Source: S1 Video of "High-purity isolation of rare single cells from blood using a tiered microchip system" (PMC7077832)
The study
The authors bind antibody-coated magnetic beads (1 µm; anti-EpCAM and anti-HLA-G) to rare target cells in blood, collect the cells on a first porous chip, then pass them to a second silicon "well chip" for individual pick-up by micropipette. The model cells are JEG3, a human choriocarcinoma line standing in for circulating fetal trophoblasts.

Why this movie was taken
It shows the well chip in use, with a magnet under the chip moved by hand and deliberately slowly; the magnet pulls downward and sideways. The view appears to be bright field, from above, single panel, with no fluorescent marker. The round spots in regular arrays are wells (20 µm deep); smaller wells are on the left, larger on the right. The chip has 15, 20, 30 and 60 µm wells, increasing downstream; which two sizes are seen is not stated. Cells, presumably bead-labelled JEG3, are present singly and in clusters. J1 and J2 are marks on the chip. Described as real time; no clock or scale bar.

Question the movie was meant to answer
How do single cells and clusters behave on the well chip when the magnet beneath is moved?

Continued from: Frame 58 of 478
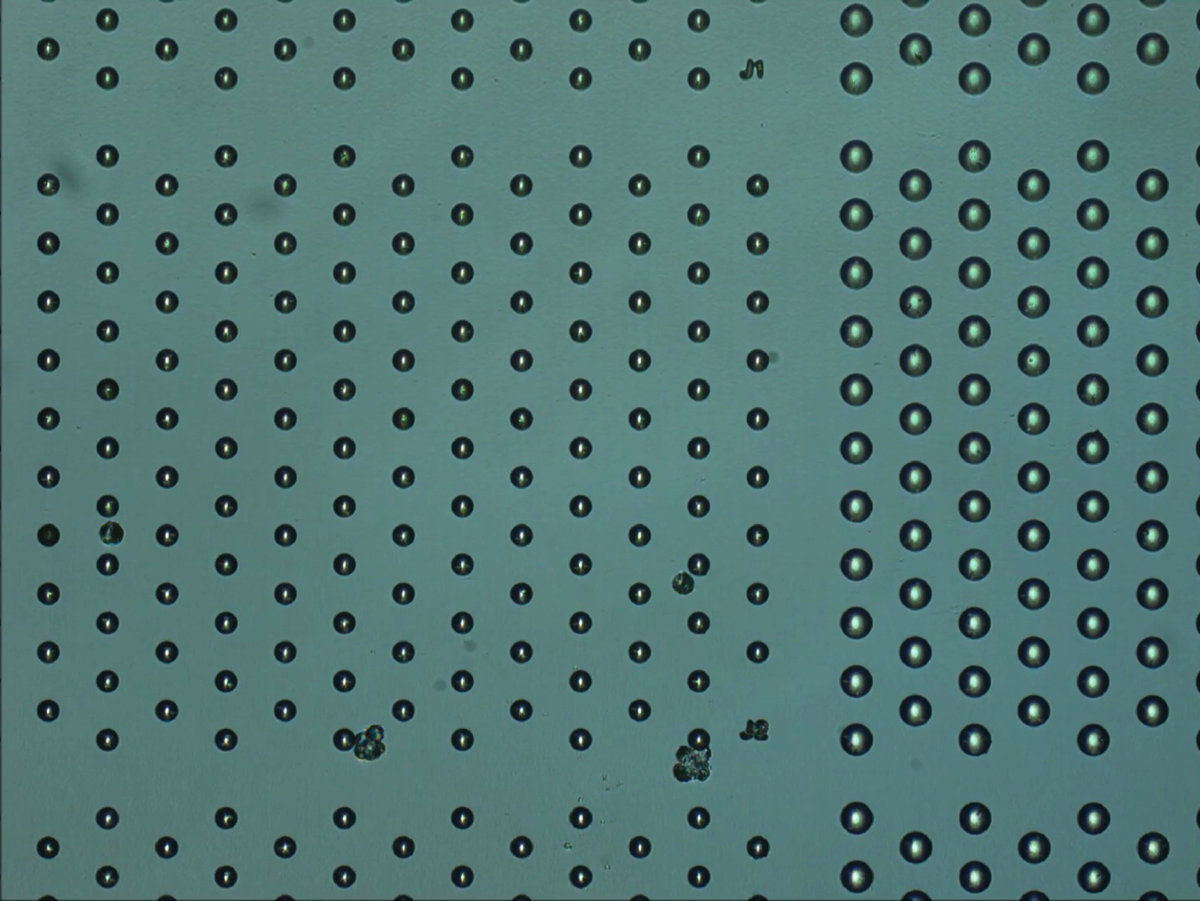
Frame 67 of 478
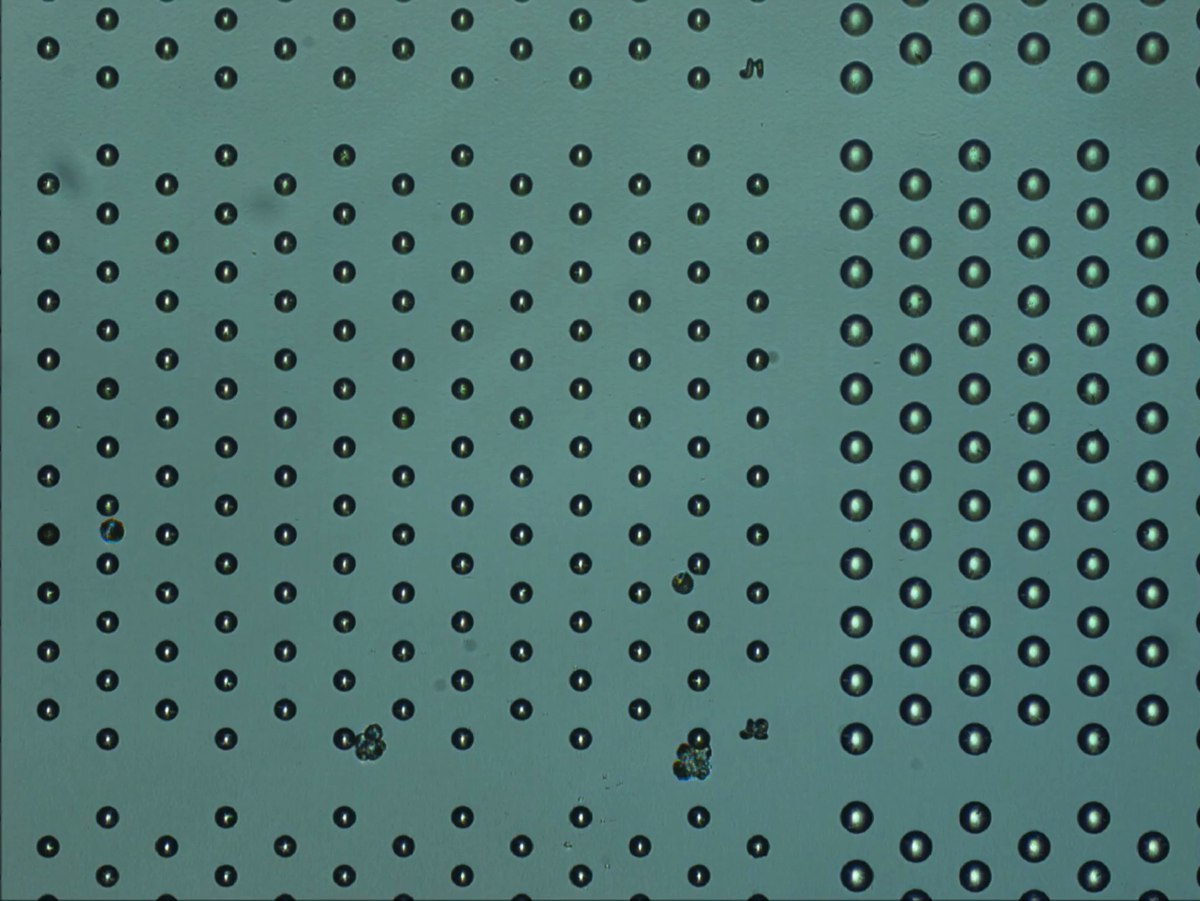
The beaded cells are turning and rocking in place, as expected if the magnet's field has begun to change beneath them. By the end of the interval the single near the larger wells has turned by about 20 degrees and the cluster farther from J2 by about 10, each pivoting with little change of place. The far-left single also turns and shifts by about a tenth of its width toward the J1 side, and the J2 cluster starts to ease the same way, while nearby wells stay fixed and sharp. The movie's picture is renewed only about every nine frames, so the apparent suddenness and the shared moment of change carry no weight; the turning and shifting do.

A round cell with an uneven bead coat can roll before it slides, because an off-centre pull turns it about its contact with the chip. This strengthens the earlier suggestion of rocking and argues against firm adhesion. The clusters stay whole, and no cell has entered a well. With displacements this small, sustained transport is not yet shown.

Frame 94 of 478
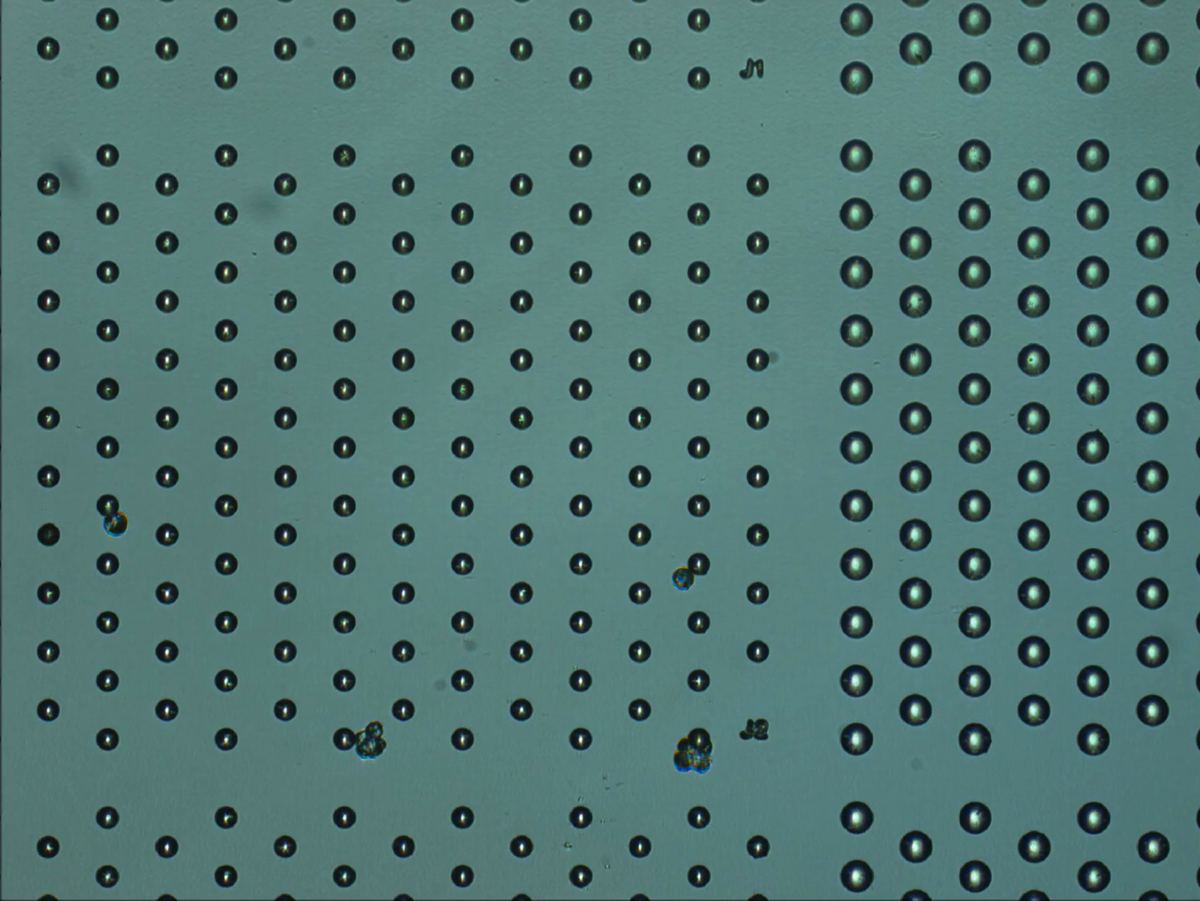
The beaded cells are now being pulled across the chip, slowly and by different amounts. Both singles and the cluster nearest J2 advance by roughly a quarter to a third of a single cell's width toward the J1 side and not clearly toward the larger wells, showing changing surface patterns as they go. The advance is spread over the interval in similar small steps, since the picture is renewed only about every nine frames. Since the cells had been rocking on the spot and now move together while the wells stay put, the magnet's sideways pull probably now exceeds the hold at the chip. The changing faces fit the earlier reading of rolling under a changing field.

The far-left single reaches a well rim, and the J2 cluster rides partly over a well without sinking in, as expected of a body wider than the opening. That cluster looks slightly turned but stays whole, so its cell contacts withstand this pull. The other cluster moves only about half as far, perhaps because of fewer beads or stronger contact with its rim. No single has visibly dropped into a well.

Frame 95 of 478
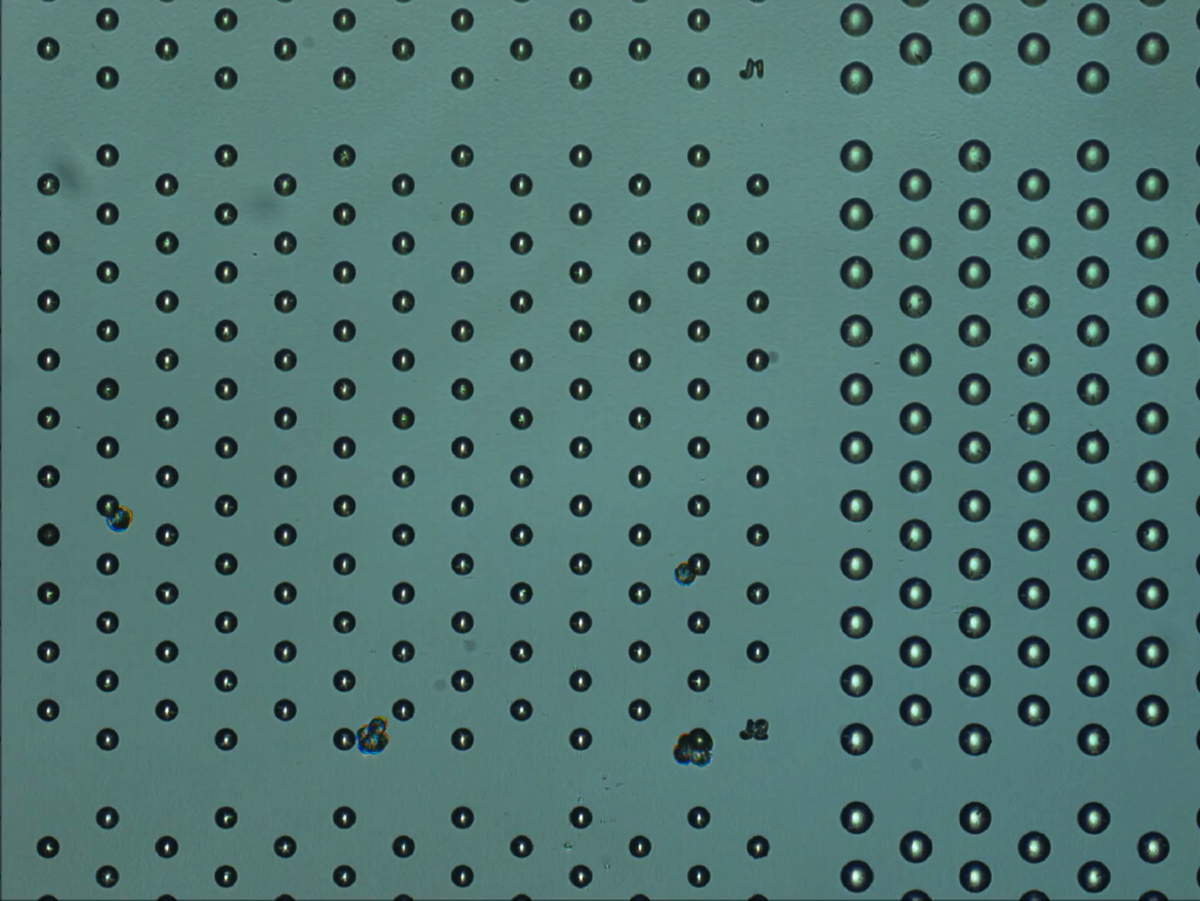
The beaded cells are being pulled together: both singles and both clusters step toward the J1 side by roughly a sixth to a quarter of a single cell's width, while the wells stay fixed. The picture is renewed only about every nine frames, so this step is the travel since the previous renewal and not a one-frame jump. It is only a little faster than the preceding steps for the singles and the J2 cluster, but clearly faster for the cluster farther from J2. It is still far too fast for crawling, so a sideways magnetic pull that has grown is likely, although a liquid flow could also move them all together.

The cluster farther from J2, which had lagged, now comes away from its well rim, so that hold was not firm adhesion. Singles and clusters advance by similar amounts, perhaps because a cluster's larger bead load offsets its greater drag. The far-left single and that cluster also shift toward the larger wells, while the other two go nearly straight, possibly reflecting the field's direction or deflection by rims. The far-left single skirts its well without dropping in, and both clusters stay whole.

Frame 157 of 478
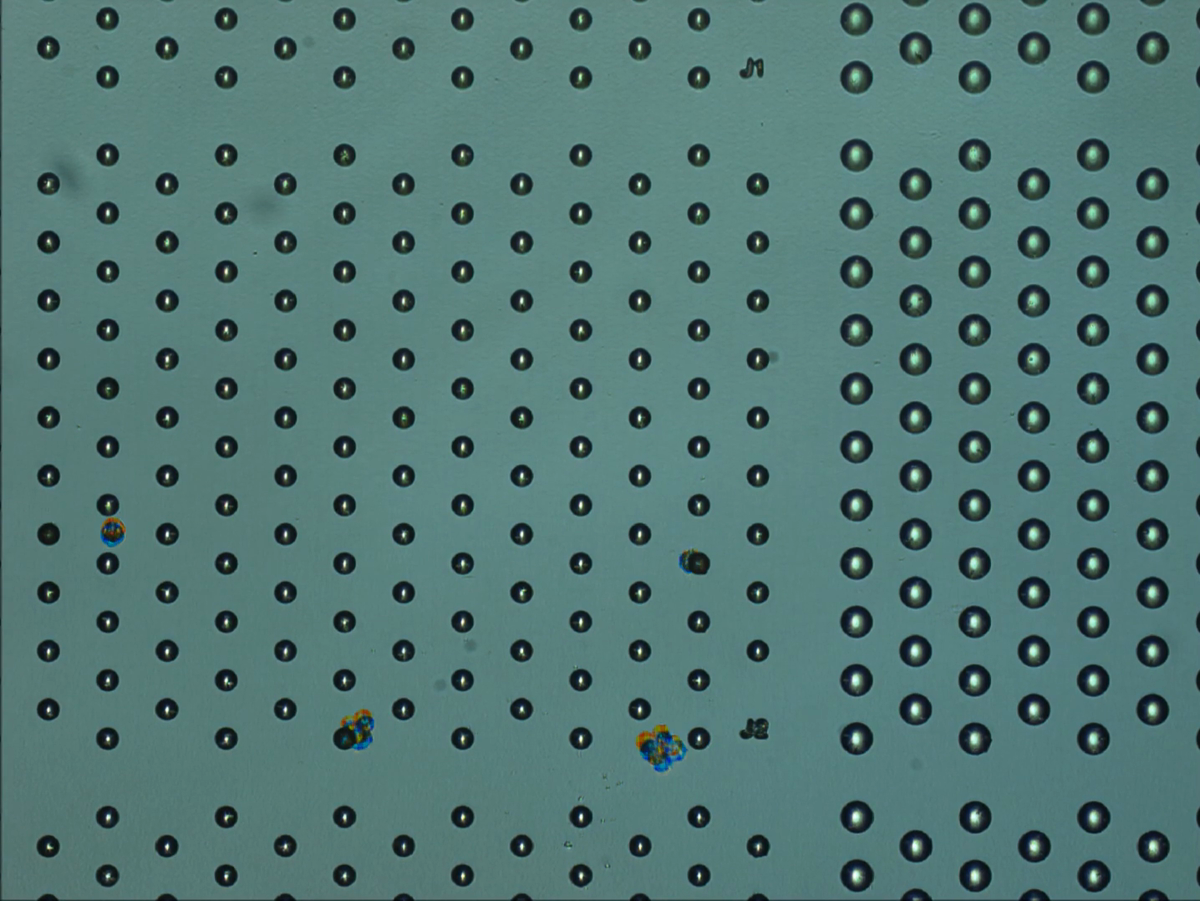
The magnet now drags the beaded cells back and forth, and a well begins to sort them by size. The far-left single and both clusters first drift toward the J1 side, pause, then reverse, heading away from J1 and from the larger wells, and late on turn back toward J1. These shared reversals fit a hand-moved magnet, though liquid flow is not excluded.

The single nearer the larger wells behaves differently. It slides over its neighbouring well early, the well's bright centre darkens, and it stays there while the others reverse. It is probably lodged in the mouth, since part of it still projects beyond the rim. The J2 cluster leaves its well and travels more than a cell width, as expected of a body that bridges the opening. The other cluster ends partly over a well, too recently to call it held. The far-left single still misses the openings. Both clusters stay whole, but the J2 cluster shows a different face, from turning or a loosened arrangement.

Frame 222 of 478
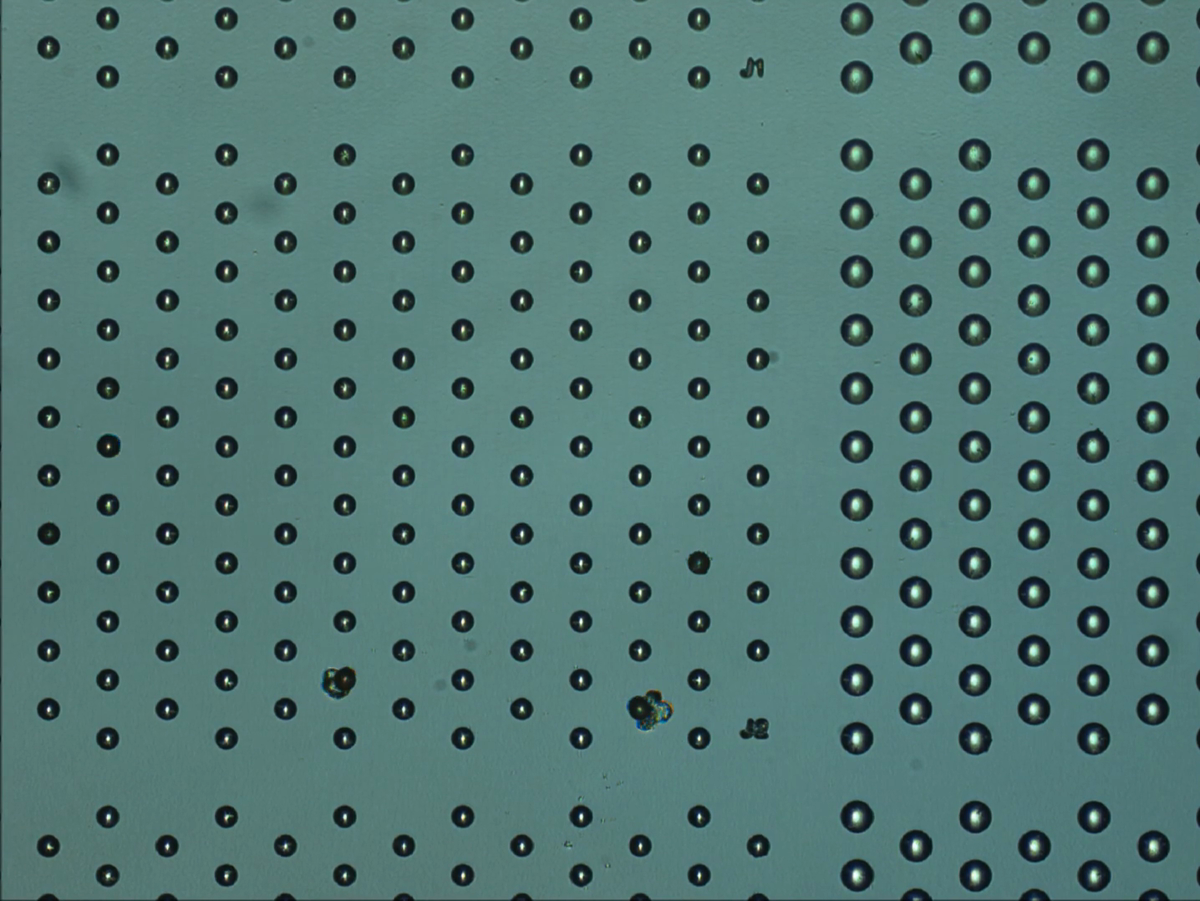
The wells now trap both singles and catch both clusters by one part. The pull again runs toward the J1 side. The single near the larger wells sinks until little of it projects beyond its rim, confirming the earlier reading of lodging. The far-left single passes over the edge of one well, travels on, and by the end has vanished into the next, whose bright centre is now dark. Capture therefore probably needs a centred, slow enough crossing for the downward pull to draw a cell in.

Both clusters reach wells early, the one farther from J2 after leaving the well it had partly covered, and then stop while the far-left single keeps moving. That contrast suggests the wells hold them, rather than the magnet pausing. One cell of each cluster has probably dipped into the mouth, anchoring neighbours that remain outside; the cluster farther from J2 also looks more compact. This corrects the expectation that clusters would simply slide past small wells. Neither visibly sheds a cell, so their contacts withstand this pull.

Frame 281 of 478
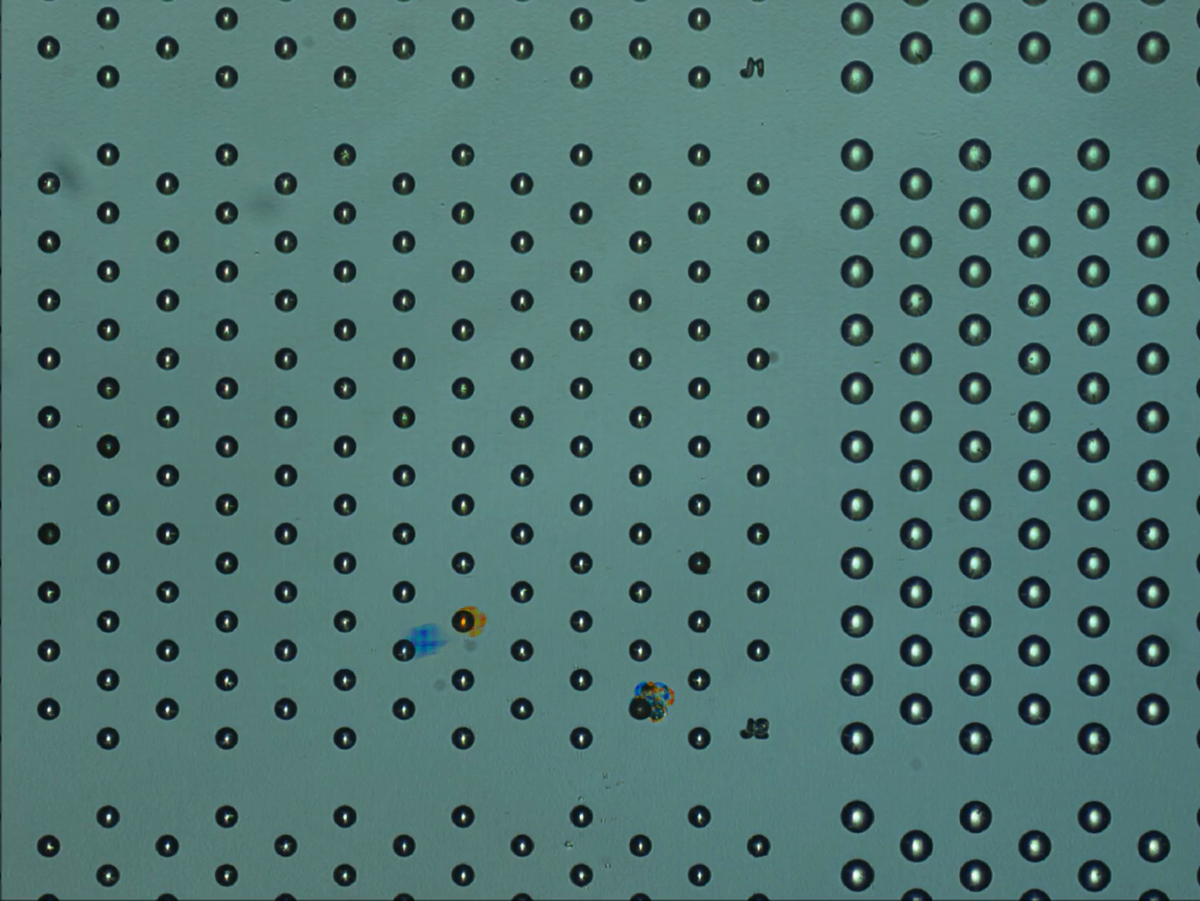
The wells now sort by how deeply a cell sits: the pull frees one cluster, but both singles stay down. The cluster farther from J2 first turns about its well, then climbs out and accelerates toward the larger wells and J1, travelling several cell widths. Its vacated well regains its bright centre, so no cell was visibly left behind, and its earlier capture was a reversible catch. The two displaced colour images at the end are probably one fast-moving cluster recorded at slightly different instants, not a cluster splitting.

The J2 cluster stays anchored over its dark well while its exposed cells swing toward J1, as if hinged on one seated cell. Its cell contacts, perhaps helped by bead bridges, therefore bend without visibly breaking. Probably the cells left outside the well give the sideways pull leverage, whereas the singles, lying below the rim, are braced by the wall. Both singles' wells stay dark throughout, confirming retention under a pull that moves a cluster.

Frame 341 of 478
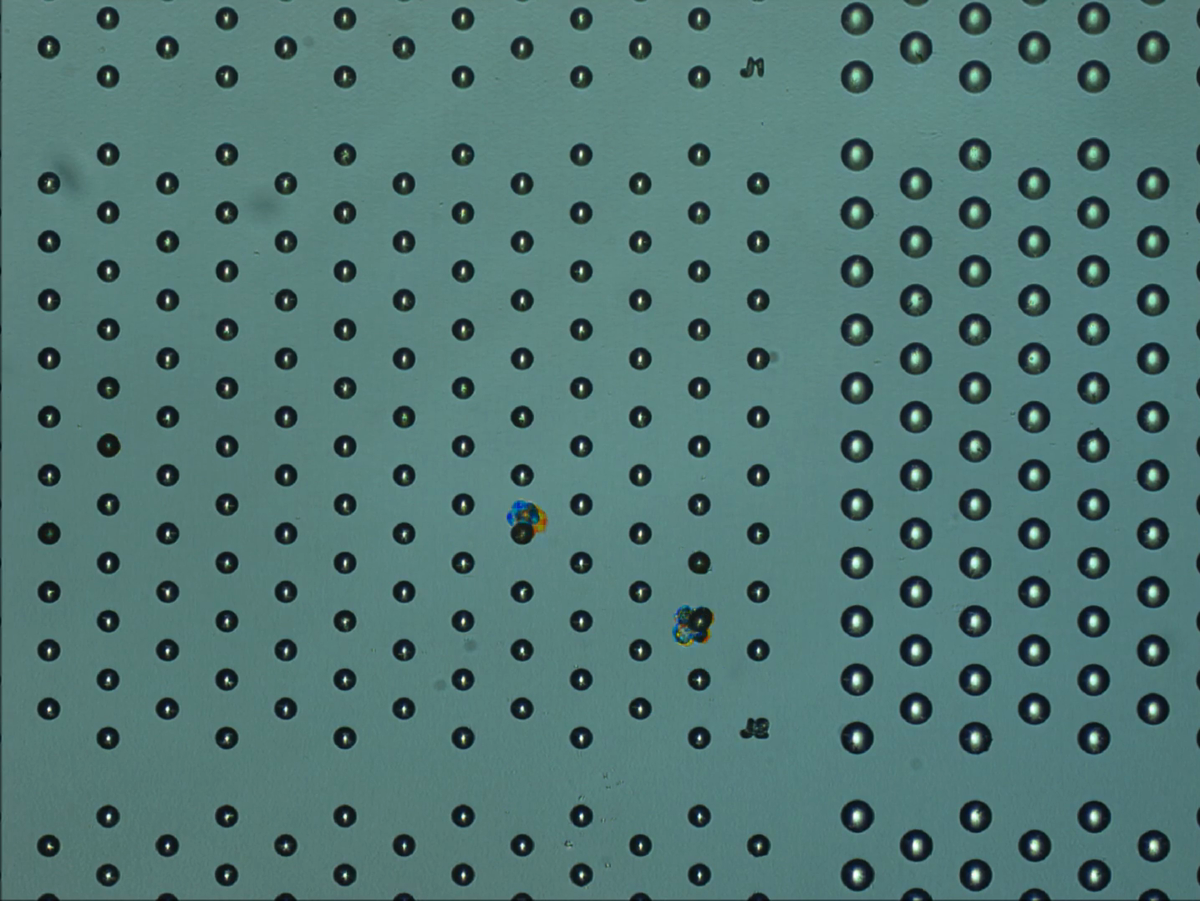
The magnet now moves both clusters by catch and release: wells hold them for a while, then they slip free and hop onward toward J1 and the larger wells. The cluster farther from J2 is caught again at a well, which darkens beneath it. Its exposed cells swing about that well before it jumps to another, where it ends held. The J2 cluster's long anchorage also proves reversible: its exposed cells shift around the rim, it pulls out, is held only briefly at the next well while its exposed cells swing round that rim toward J1, and stops over another.

One cell probably dips into each mouth as a temporary anchor, until the shifting pull, levered by the cells outside, lifts it over the rim. Vacated wells regain their bright centres, so neither cluster visibly leaves a cell behind, and cell contacts, perhaps with bead bridges, survive repeated tugging. Both singles' wells stay dark, strengthening the view that depth below the rim, rather than adhesion alone, secures a cell.

